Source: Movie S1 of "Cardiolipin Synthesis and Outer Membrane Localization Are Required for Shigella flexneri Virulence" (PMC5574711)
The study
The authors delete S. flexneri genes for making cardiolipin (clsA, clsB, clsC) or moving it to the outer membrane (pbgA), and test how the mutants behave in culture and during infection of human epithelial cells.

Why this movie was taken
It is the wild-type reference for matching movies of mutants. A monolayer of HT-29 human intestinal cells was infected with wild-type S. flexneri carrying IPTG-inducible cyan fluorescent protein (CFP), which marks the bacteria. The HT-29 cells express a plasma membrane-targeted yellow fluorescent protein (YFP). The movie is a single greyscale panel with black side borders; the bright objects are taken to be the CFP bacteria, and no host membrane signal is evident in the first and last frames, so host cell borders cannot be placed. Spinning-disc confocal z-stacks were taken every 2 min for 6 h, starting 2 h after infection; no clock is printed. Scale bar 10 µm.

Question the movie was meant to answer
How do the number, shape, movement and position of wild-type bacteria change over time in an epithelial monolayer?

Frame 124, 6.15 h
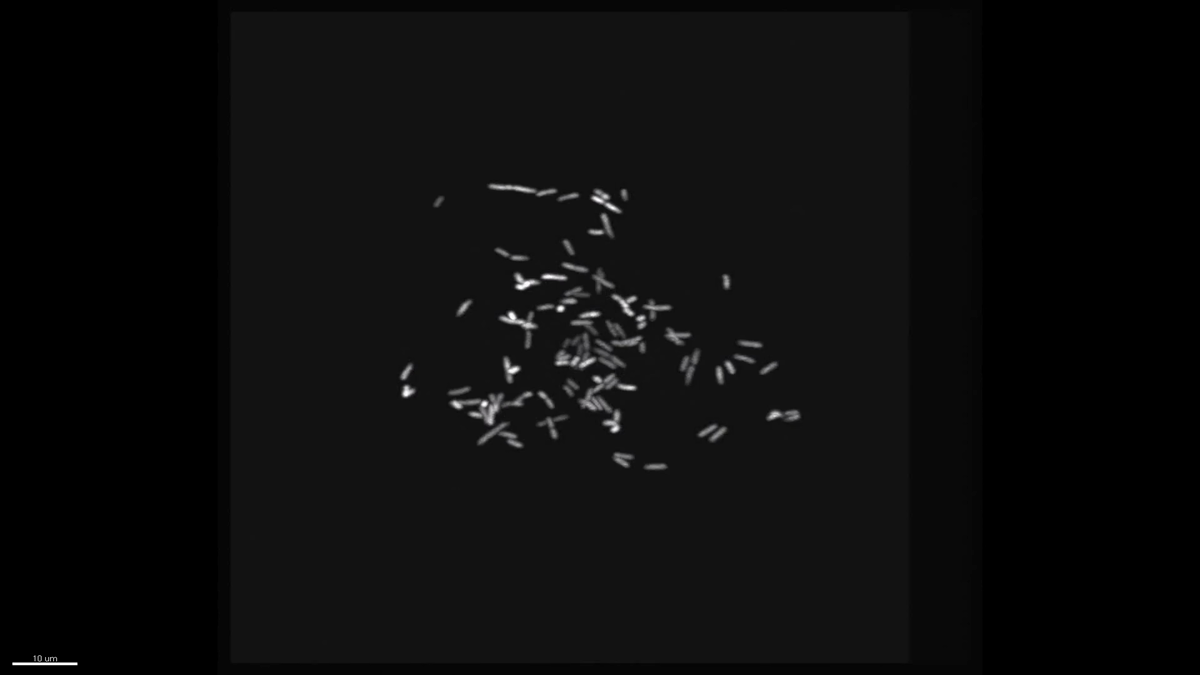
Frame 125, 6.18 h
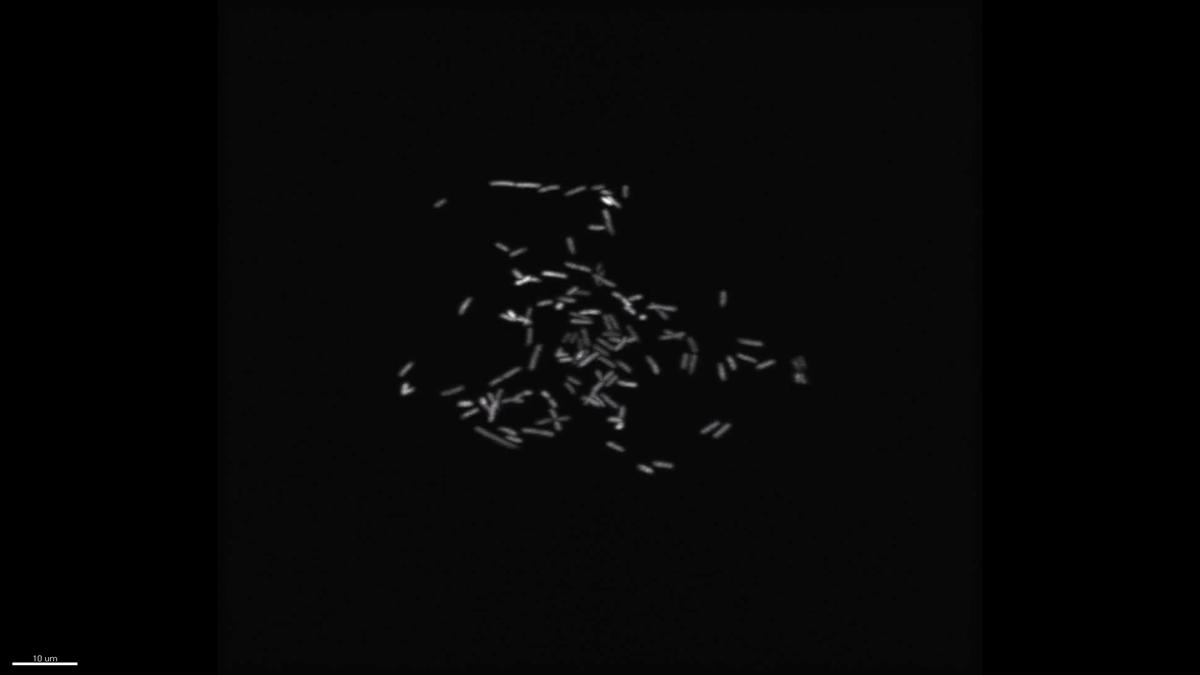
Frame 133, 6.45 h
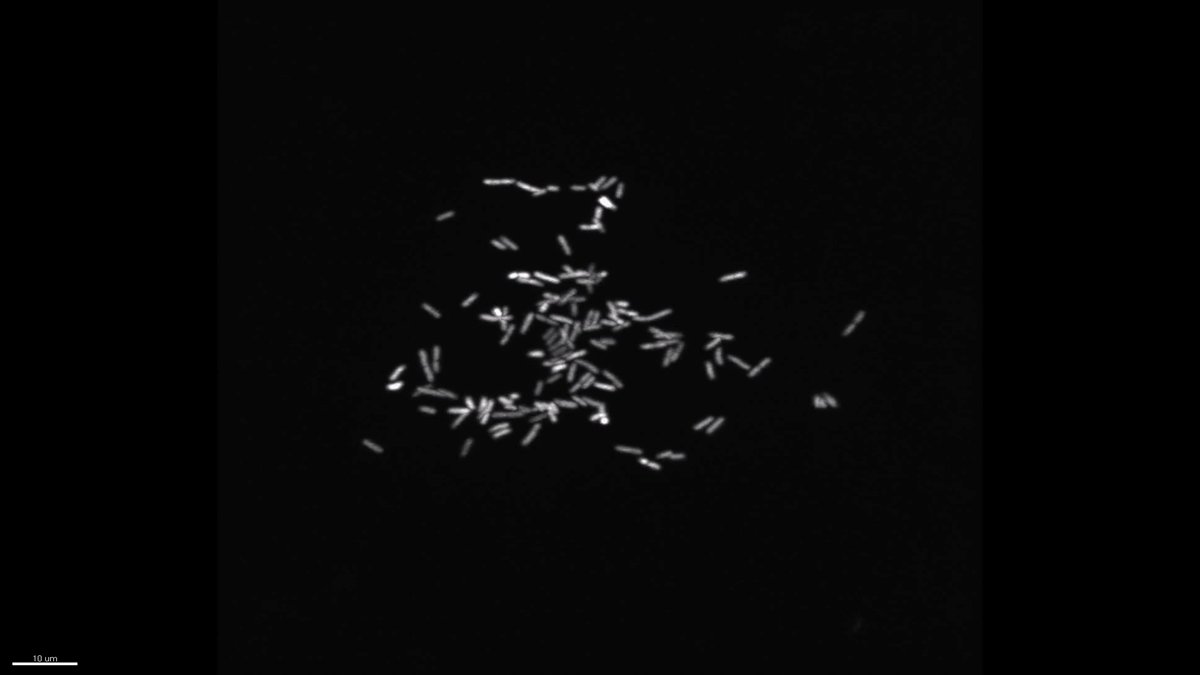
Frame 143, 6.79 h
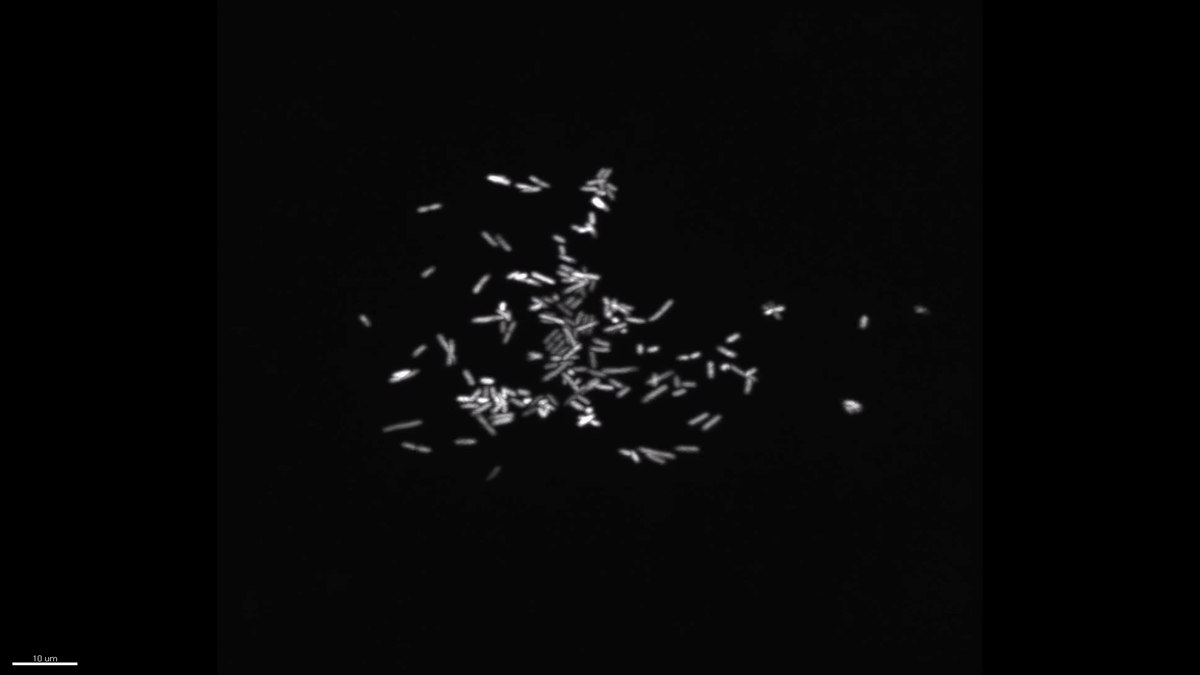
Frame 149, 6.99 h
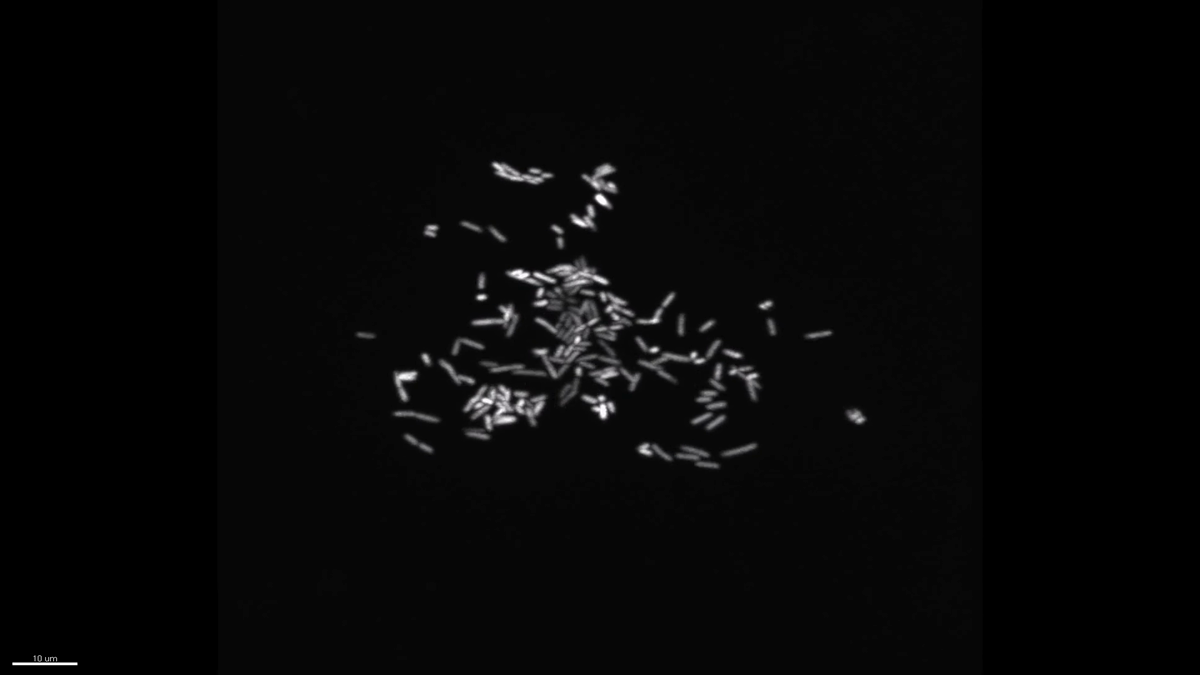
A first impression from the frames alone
Separate motile rods become a compact unit that shuttles for about 2 h without growing or dispersing. Seen: a few separate rods lie far out at 5.67 h and meet in a cross-like group by 5.74 h. About four short bacteria then become a tight cluster, which shifts several micrometres outward and back repeatedly and still has about four members at 8.00 h. Other bacteria approach and leave without freeing them. The members assembled rather than simply dividing in place. Inference: gathered rods may have been captured in one compartment, such as an autophagic or spread-derived vacuole, or held by mutual adhesion. Repeated displacement of the whole group suggests a carrier pulled by the host cytoskeleton. A dying or loosened host cell or fragment carrying them is another possibility.

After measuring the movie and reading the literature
One clump of bacteria stops growing, keeps moving
In one event in one movie, two Shigella bacteria, probably sisters, divided into about four cells at the edge of an infected patch, stayed together as one lump and for about two hours were moved around by micrometres without measurable growth, while bacterial area in the whole field more than doubled; what holds or moves them is untested.

What cannot be tested comes first: the movie shows bacteria only. No host membrane, septin, autophagy or cytoskeletal signal is visible, so any enclosure or carrier is inference. The case is also a single event.

Wild-type Shigella normally divides, moves on actin tails and scatters into neighbouring cells. One small group at the far right edge behaves differently. The first reader described separate rods meeting, locking together and shuttling for two hours without growing. The cohesion, lack of growth and motion are supported; the assembly and the regular shuttle are not.

The founders look like a pair. A long rod at frame 98 is followed by two rods, together by frames 106-110. A third rod touches at frame 112, when the merged signal is close to the sum of all three; a rod is separate at 113, and the signal then returns near the pair's level. Four cells are seen by frames 117-122. Identities across two-minute gaps are inferred.

After that the lump does not measurably grow. Its log area changes by -0.11 per hour, against +0.44 for the field. An earlier compact cluster gave +0.50 by the same kind of measure, then separated into rods. Two cautions apply: that cluster's area still rose more slowly than its field, so tight clumps under-report growth, and tightening of the late lump may hide some early growth.

Arrest is not special to the lump. A still, loose pair on the same flank also does not visibly divide for over two hours. Nor does compactness imply arrest: of two compact clusters measured, one grew and one did not.

Relative to the still pair, the lump covers about 7 by 5 micrometres in frames 136-179, reversing often and ending 1.8 micrometres away, after one earlier 6-micrometre jump. Drift cannot explain this. The motion is confined and favours no particular motor.

My best guess, about even odds, is host restraint: a septin cage, known to stop most trapped Shigella from dividing in HeLa cells and to limit proliferation, or a spread vacuole never escaped, a failure known in HT-29 cells. Sister adhesion with damage, or a dying host cell, remain possible.

The paper says only that wild type divides, moves and spreads; its HT-29 figures do not show this. None of three mutant movies shows a mobile, non-growing clump; the clsA movie has a slowly drifting doublet with flat area. What is left as new is one modest case. The original YFP stacks would show whether a membrane surrounds it.

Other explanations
1) Failure to separate or adhesion, with growth arrest from bacterial or host-cell damage: 25%. For: founders probably sisters; a second pair is arrested without clumping. Against: members rearrange from chain to block but never part.
2) Dying, rounded or loosened host cell or debris carrying them: 15%. For: jitter at the patch edge. Against: a motile rod group comes close at frames 151-160 and moves on; the lump stays in view for over 2 h. Host cell not visible.
3) Measurement artefact for the growth claim (projection overlap, compaction): 5%. Drift is excluded by the still pair and there is almost no saturation, but overlap can hide one or two members.
4) Several unrelated motile rods captured together (first reader): 5%. Only one clear joiner was seen and a rod leaves at frame 113.
Directed transport by microtubules or actin is a separate question, not tested; reversing, confined steps do not favour it.

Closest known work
Nearest: PMC6299245 (opened, passages). Septins cage dividing Shigella in HeLa, and 92.7% then fail to divide. Same: live bacteria divide, then arrest. Differs: septins were labelled; here no label, HT-29 cells, and a four-cell lump that moves.
PMC4931556 (opened, passages): septin cages restrict proliferation and motility. Same: arrest. Differs: HeLa, labelled cages.
PMC12165337 (opened, passages): HT-29 live tracking of CFP Shigella; some bacteria fail in double-membrane vacuoles. Differs: single bacteria tracked.
PMC4236203 (opened, passages): escape failure without type 3 secretion in HT-29.
PMC13732209 (opened, passages): septin binding inhibits Shigella growth.
PMC10844605 (not opened, abstract only): dynein in vacuolar escape after entry.
Left as new: only the one recorded case of a small non-growing lump that stays together and moves for about 2 h, cause unknown.

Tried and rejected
Image-registration drift correction was unreliable because the growing patch itself shifts (about 30 px apparent shift), so a nearby still pair was used. Early tracks jumped onto that pair or failed and were discarded; the final track mis-locked at frame 176 only, which was removed. Shared flank displacement: rejected. Assembly from four independent rods: not supported. Regular shuttle: not supported. Clump arrest as something unique to clumps: not supported, because a loose pair is also arrested and the early clump grew. Literature searches for growth-arrested subpopulations and clump transport found no direct match.

